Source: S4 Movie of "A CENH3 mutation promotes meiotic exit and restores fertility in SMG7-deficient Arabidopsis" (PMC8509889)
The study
The authors study cell division in Arabidopsis thaliana, in meiosis and in mitosis. Part of the work compares mitosis in root cells of wild-type plants and of plants with a mutation in the gene for the centromeric histone CENH3, with or without the microtubule drug oryzalin.

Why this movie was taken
It is the wild-type recording without oryzalin, for comparison with the other root movies. It shows the root tip of a living seedling expressing HTA10:RFP, a chromatin marker, so the bright objects are chromatin, shown here in grey; cell outlines and microtubules are not labelled. Seedlings grew in glass-bottom dishes and were imaged on an inverted confocal microscope with a 40x objective, one image per minute. Single panel, 60 frames; the printed clock runs from 0:00:00 to about 0:59:00 (h:min:s). The scale bar reads 15 µm in the first frame and 11 µm in the last, with nearly the same drawn length, so the magnification seems to change during the movie; the paper does not explain this.

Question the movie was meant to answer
How does chromatin look and move as wild-type root cells go through mitosis, and how long do the stages last?

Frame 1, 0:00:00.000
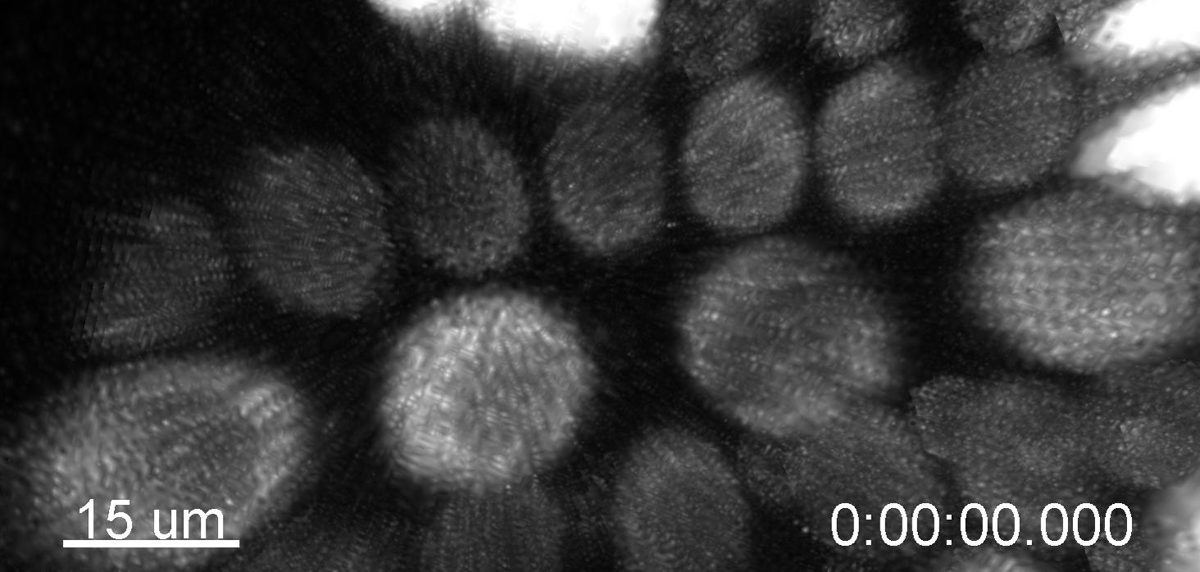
These are nuclei of the root tip, where meristem cells divide and add new cells along files. HTA10:RFP is a tagged histone H2A, built into nucleosomes, so it shows DNA packing and position, while walls and cytoplasm stay dark. In a plant mitosis, chromatin condenses, the nuclear envelope breaks down, and a spindle built without centrosomes captures chromosomes at kinetochores, which assemble on CENH3 nucleosomes. The chromosomes align, sister chromatids separate, and a phragmoplast builds the new wall between daughter nuclei. This untreated wild-type recording sets the normal appearance and timing, against which a CENH3 defect or microtubule loss under oryzalin can be judged.

At the start, the chromatin in the readable nuclei fills rounded or oval territories, with no metaphase plate or separating chromosome sets, so these cells are probably in interphase, or at most early prophase. A curved row of smaller nuclei probably marks one cell file beside larger nuclei of another tissue layer. One large round nucleus is brighter than most, but for its brightness its chromatin is no coarser than its neighbours', so more DNA, more tagged histone or a better depth explains it as well as early condensation. The fine striping is probably an image-processing pattern, so it cannot be read as chromosome threads. The saturated bodies at the edge cannot be staged.

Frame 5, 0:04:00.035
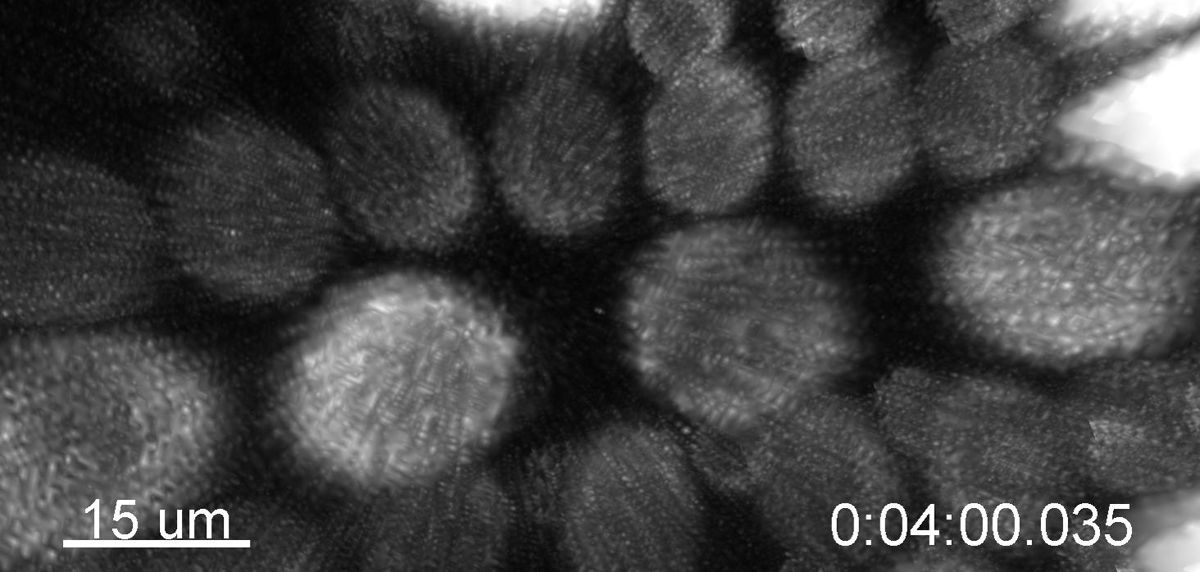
No readable nucleus enters a new mitotic stage in these four minutes. The large bright nucleus keeps its HTA10:RFP spread through one rounded territory, and its texture flickers from minute to minute without becoming coarser, resolving into separate chromosomes or gathering into a plate. That is no advance in condensation, so it could be in any part of interphase or, at most, early prophase, and it stands out from its neighbours mainly by brightness. They also stay intact, which fits interphase, the longest part of the cycle, during which cells grow and copy their DNA before spindle assembly.

The nuclei move mostly in one shared direction, as expected if the living root is growing or slipping in the dish, rather than nuclei migrating inside their cells. The spacing between nuclei widens along the row, but the view itself is enlarging and perhaps tilting, so neither this nor the apparently larger nuclei can be read as cell elongation or nuclear swelling.

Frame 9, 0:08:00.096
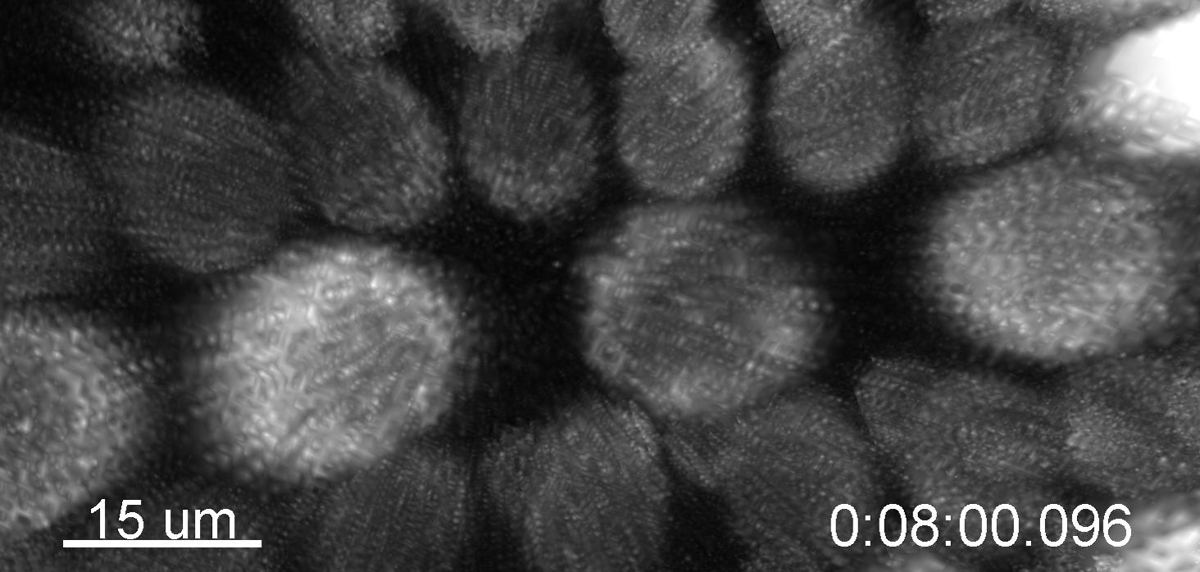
The bright nucleus still has not entered a later mitotic stage. Its HTA10:RFP fills one rounded territory, and the coarse patches change every minute without lasting as threads, so G2 and early prophase both remain possible. A cell in late G2 or prophase would probably be reorganising its cortical microtubules into a preprophase band around the nucleus, which this chromatin marker cannot show.

Its large neighbour has a dimmer interior and a brighter margin, with a brighter patch along one side over the last few minutes. The dim region may be a nucleolus, where ribosomal RNA production leaves little room for bulk chromatin, and the patch may be denser chromatin. Neither amounts to chromosome condensation, and a shift in depth could produce both: nuclei of another row become visible as a saturated body disappears, so the optical section is probably moving through the root. The other readable nuclei still look like interphase.

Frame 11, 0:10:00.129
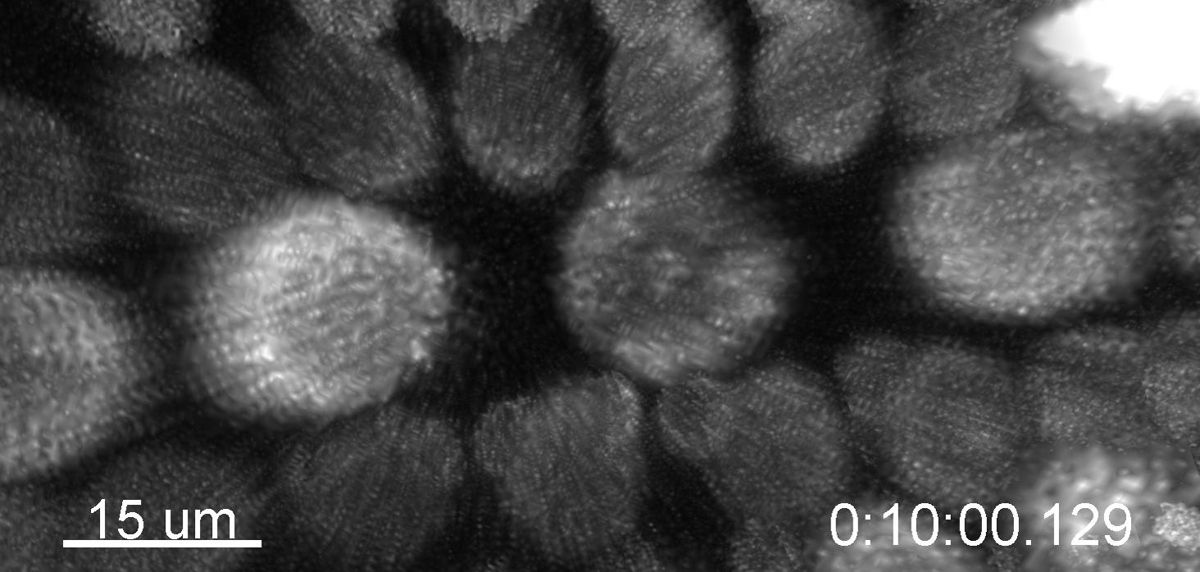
No nucleus breaks out of its rounded territory in these two minutes, so chromosome alignment and separation still lie ahead for any cell here that is preparing to divide. The brightest nucleus keeps HTA10:RFP throughout, and the dense spots on its margin appear only in the latest minute, too briefly to count as condensing chromosomes.

Its large neighbour changes more: the bright patch along one side fades while small bright clumps appear in its formerly dim middle. That weakens my nucleolus reading, because a nucleolus should stay poor in chromatin unless the section has moved to another depth. The clumps could be early chromatin condensation, making this nucleus a second prophase candidate, but they would have to persist and sharpen into threads. The surrounding nuclei remain evenly labelled, as in interphase, and drift together with the root.

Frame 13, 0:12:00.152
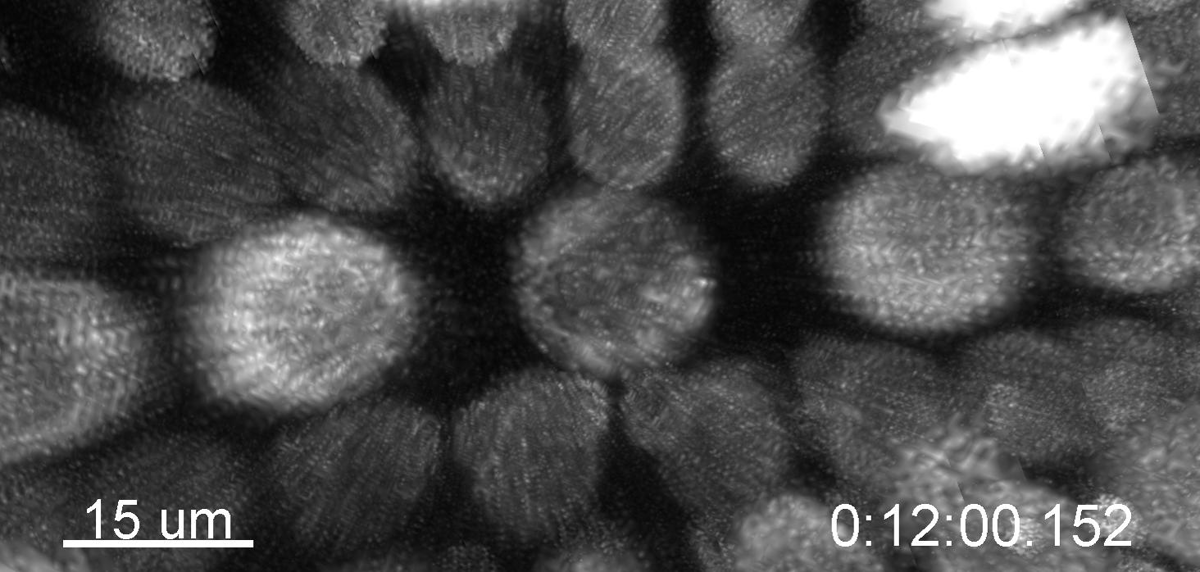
The large neighbour that I raised as a second prophase candidate now looks more like one. The clumps in its HTA10:RFP have persisted for three frames and show as short arcs and patches at 11 min: its chromatin is about a quarter more uneven than during the first eight minutes, while the chromatin of the nuclei on either side has become no coarser. A change in depth or magnification should have affected those neighbours too, so chromatin is probably starting to condense here. The brighter patches lie along the margin around a dimmer middle, as expected if condensing chromosomes stay near the nuclear envelope and a nucleolus still fills the centre. The outline is still smooth and round, so the envelope is probably intact, and no separate chromosomes can be counted.

The brightest nucleus keeps one rounded territory, with a finer texture than before and no plate, so it is probably in interphase, perhaps G2. The next nucleus along the row, now more fully in view, is whole too, with a slightly dimmer middle that could be a nucleolus.

All the large nuclei look smaller together, and the view is changing, so this is not chromatin compaction. The saturated body coming into view is cut off along a straight edge and cannot be staged.

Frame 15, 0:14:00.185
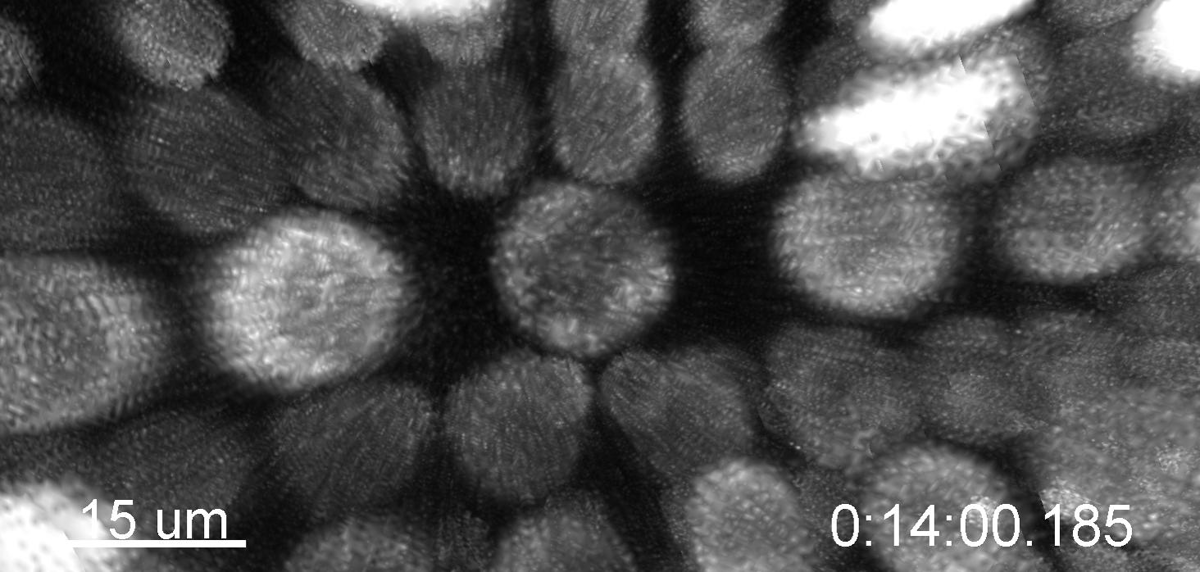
The second prophase candidate is condensing further. Its HTA10:RFP is now about 40% more uneven than at the start, with many small bright clumps crowded toward the margin and a dimmer middle, while the nuclei on either side keep the texture they had. Some bright dots could be chromocentres, the compact heterochromatin of Arabidopsis interphase nuclei, but these should have been as clear ten minutes ago; a steady gain since 10 min fits chromosomes shortening along the envelope around a nucleolus that has not yet dispersed. No single clump can be followed from minute to minute, and the nucleus stays round, so this is prophase before envelope breakdown, probably with its preprophase band already in place, although microtubules are not labelled. No other nucleus breaks up, forms a plate or separates chromatids. The brightest one stays whole, with a slightly dimmer middle that may be a nucleolus.

The saturated body beside the row now shows a narrower bright core with a dimmer, ragged border, and a similar elongated body lies parallel to it. They could be dense chromatin, even a recently divided pair, but no separation was seen and saturation hides their structure. The imaged depth is probably still shifting, since more nuclei come into view below. The falling magnification explains at least part of the shared shrinkage.

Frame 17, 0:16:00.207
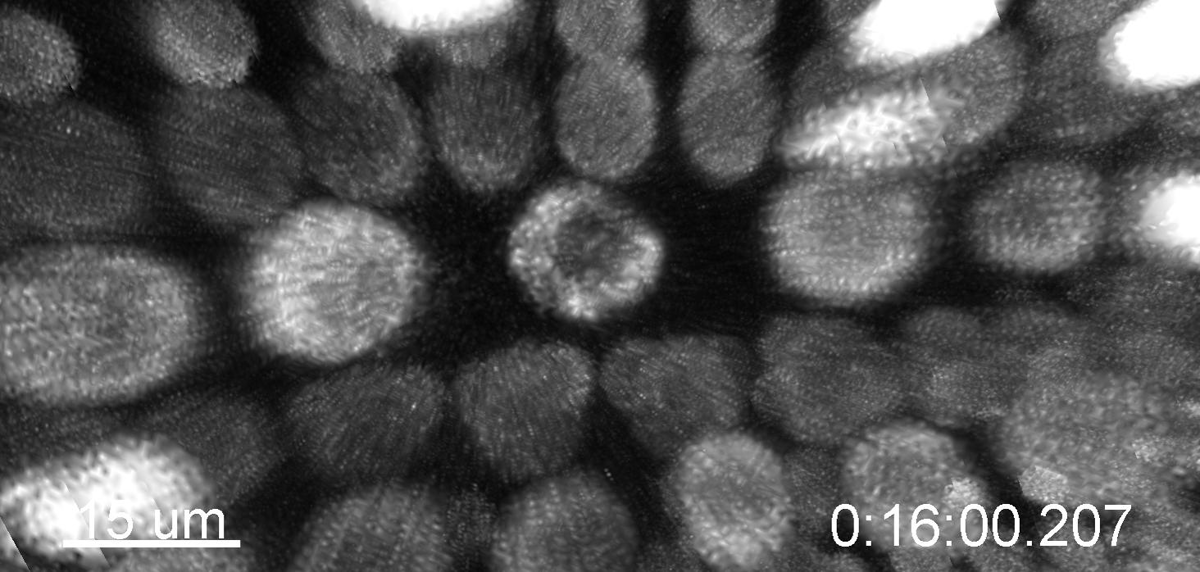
The cell that had been condensing its chromatin now looks close to, or at, the end of prophase. In the last minute its HTA10:RFP changes from a dim round disc, patchy at the rim, to a brighter ring of coarse clumps around a sharply dark, round centre. The ring is also about 15% narrower than the disc, against 6 to 8% for its neighbours, so the chromatin has drawn together.

Condensed chromosomes around a remaining nucleolus would give this pattern in late prophase. It comes about six minutes after the first lasting clumps, so the slow part of condensation comes first and the contraction is abrupt. The suddenness suggests nuclear envelope breakdown, when chromatin loses its anchorage to the envelope and spindle microtubules can reach the kinetochores, but neither envelope nor microtubules are labelled. A new optical depth could expose the dark centre, though the neighbours show no matching change. If this is mitotic entry, the ring should next gather into a plate.

The brightest nucleus and the others in the row stay whole. The fading of the saturated body beside them still cannot be staged.

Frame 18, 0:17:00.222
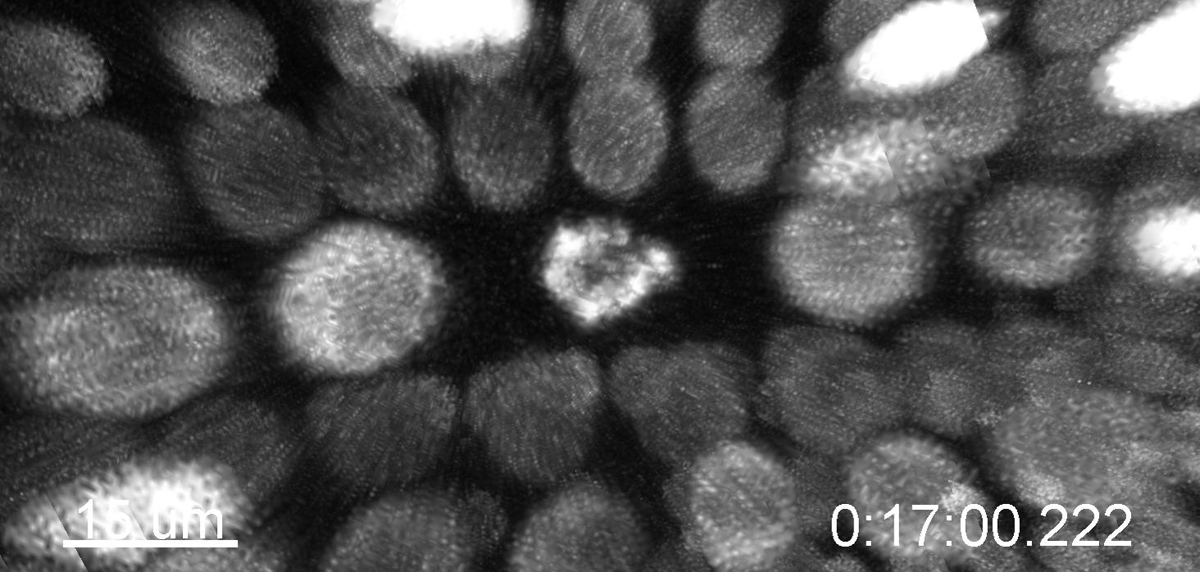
The dividing cell has probably entered prometaphase. Within one minute its chromatin loses the round outline of a nucleus and becomes a smaller, brighter, jagged mass of HTA10:RFP clumps, with one cluster jutting out to the side. A nucleus whose envelope still held its chromatin should keep a smooth margin, so this supports the envelope breakdown I suggested, probably between the last frame and this one or just before. Spindle microtubules may now be capturing kinetochores and pulling the chromosomes unevenly, although neither is labelled.

The dark centre has shrunk and become irregular, as expected if the nucleolus is dispersing and chromosomes are moving into its space. A depth shift is now a weak explanation, because the neighbours on both sides in the row keep their size and smooth outlines, including the brightest nucleus, which still looks like interphase. The chromosomes have not yet formed a plate, so alignment is the next step to watch for.

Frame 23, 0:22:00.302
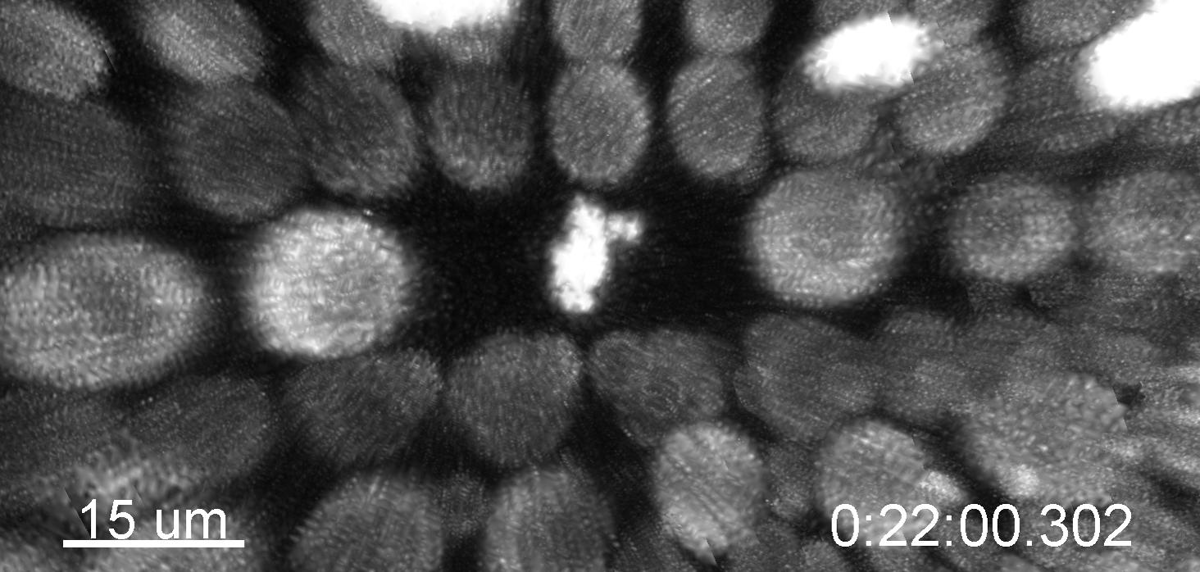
The dividing cell is gathering its chromosomes into a metaphase plate, and one small group is late. By 18 min the jutting cluster has separated from the main mass along the cell file, while a smaller clump projects briefly from the opposite side and is back in the mass a minute later. By 19 min the late cluster lies about 9 µm away, centre to centre, on what is probably one side of the spindle, while the main mass has closed its dark centre. The cluster carries about 13% of the HTA10:RFP signal, close to one chromosome of the ten in a diploid Arabidopsis cell, or at most two. The mass then narrows into a bright bar across the file, and from 20 min the cluster moves back until it touches the bar near its end.

This fits congression: kinetochores of one or two chromosomes probably first attached toward one pole, then gained attachment to the other, and microtubule forces drew them to the middle. In other cells, unattached kinetochores delay anaphase through the spindle checkpoint, and sister chromatids have not separated here. Alignment is therefore nearly complete five to six minutes after the probable envelope breakdown. The bar's orientation predicts daughters along the file. The neighbouring nuclei remain whole.

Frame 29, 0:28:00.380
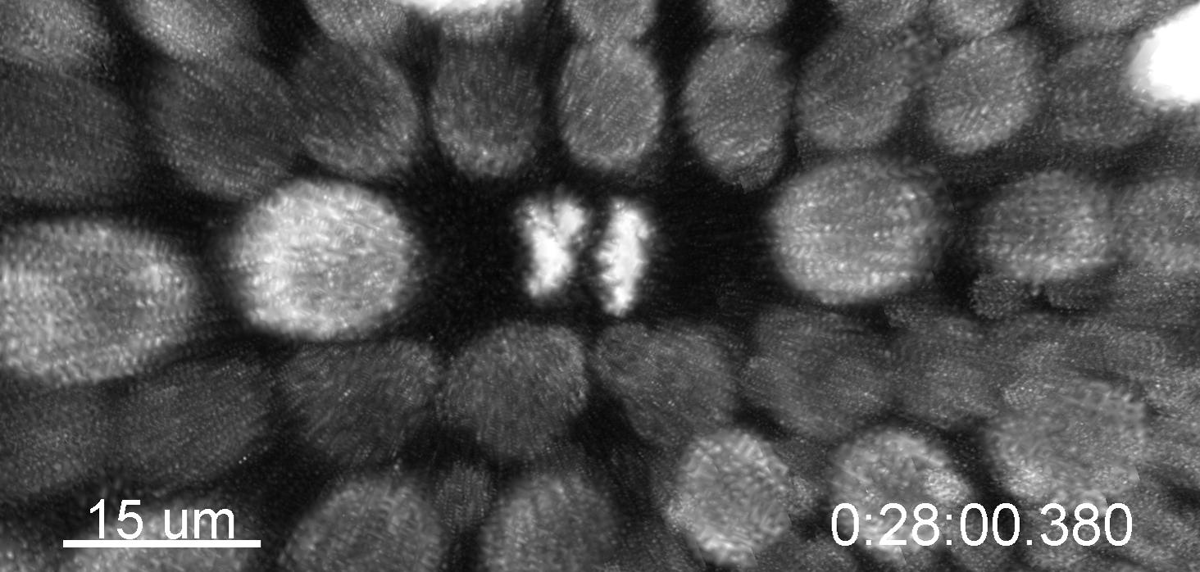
The dividing cell has completed alignment and entered anaphase. By 23 min the late cluster has joined the plate, and the single compact bar of HTA10:RFP then persists through 26 min, so the fully aligned stage lasts about three to four minutes. This wait fits a spindle checkpoint that is satisfied only after the last kinetochores attach to both poles. At 27 min the bar widens and becomes uneven, and by 28 min two parallel chromatin sets lie about 5 to 6 µm apart, centre to centre, along the cell file, as the plate predicted.

Separase has probably cut the cohesin holding sister chromatids together, freeing kinetochore microtubules to pull them poleward. The ragged inner edge of one set probably marks chromosome arms trailing behind centromeres. No lagging chromosome or bridge is visible in this plane, consistent with working centromeres. Anaphase therefore starts roughly 10 minutes after the probable envelope breakdown, while neighbouring nuclei stay whole.

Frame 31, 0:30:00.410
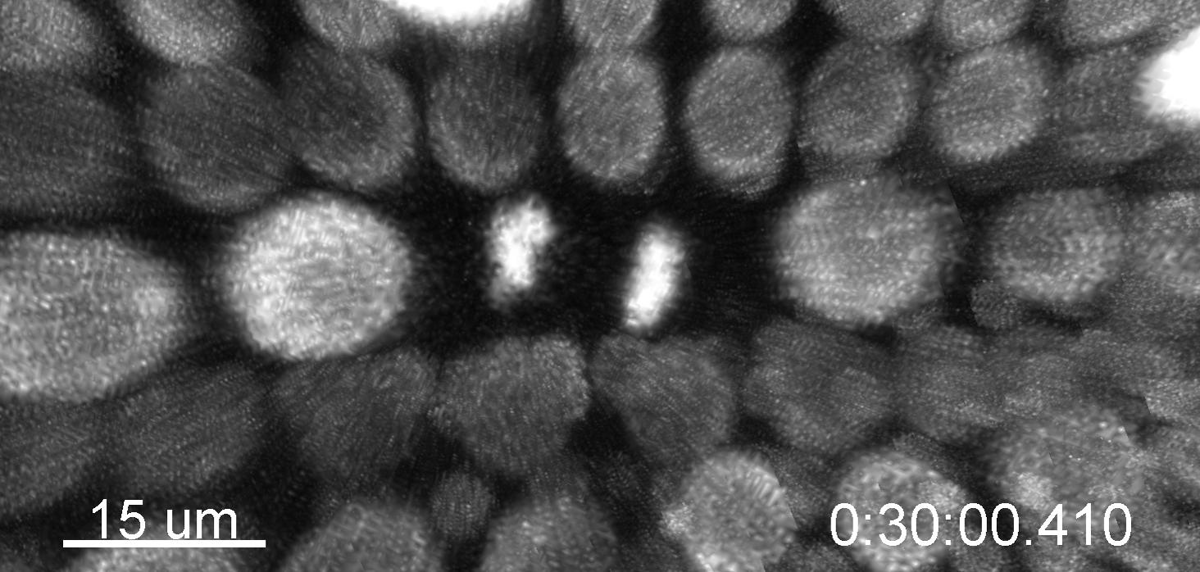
The dividing cell is carrying its sister chromatid sets through anaphase, with the fastest movement already behind it. The sets move from about 5.5 µm apart, centre to centre, to roughly 8.5 µm at 29 min and 10 µm at 30 min, so separation slows from about 3 to under 2 µm per minute. Shortening kinetochore fibres probably drove the early movement, with spindle elongation perhaps adding to it, but HTA10:RFP cannot separate the two. Slowing would fit chromatids nearing the poles.

The ragged inner edge seen at 28 min smooths out in the set where it was clearest, as trailing arms are drawn in. The gap stays dark, with no resolved bridge or laggard in this plane. A phragmoplast is probably organising there, unseen. The two sets now lie slightly offset across the file, perhaps from spindle rotation or a changing view. Both remain dense and bar-shaped, so re-formation of rounded nuclei is not yet visible. Neighbouring nuclei remain whole.

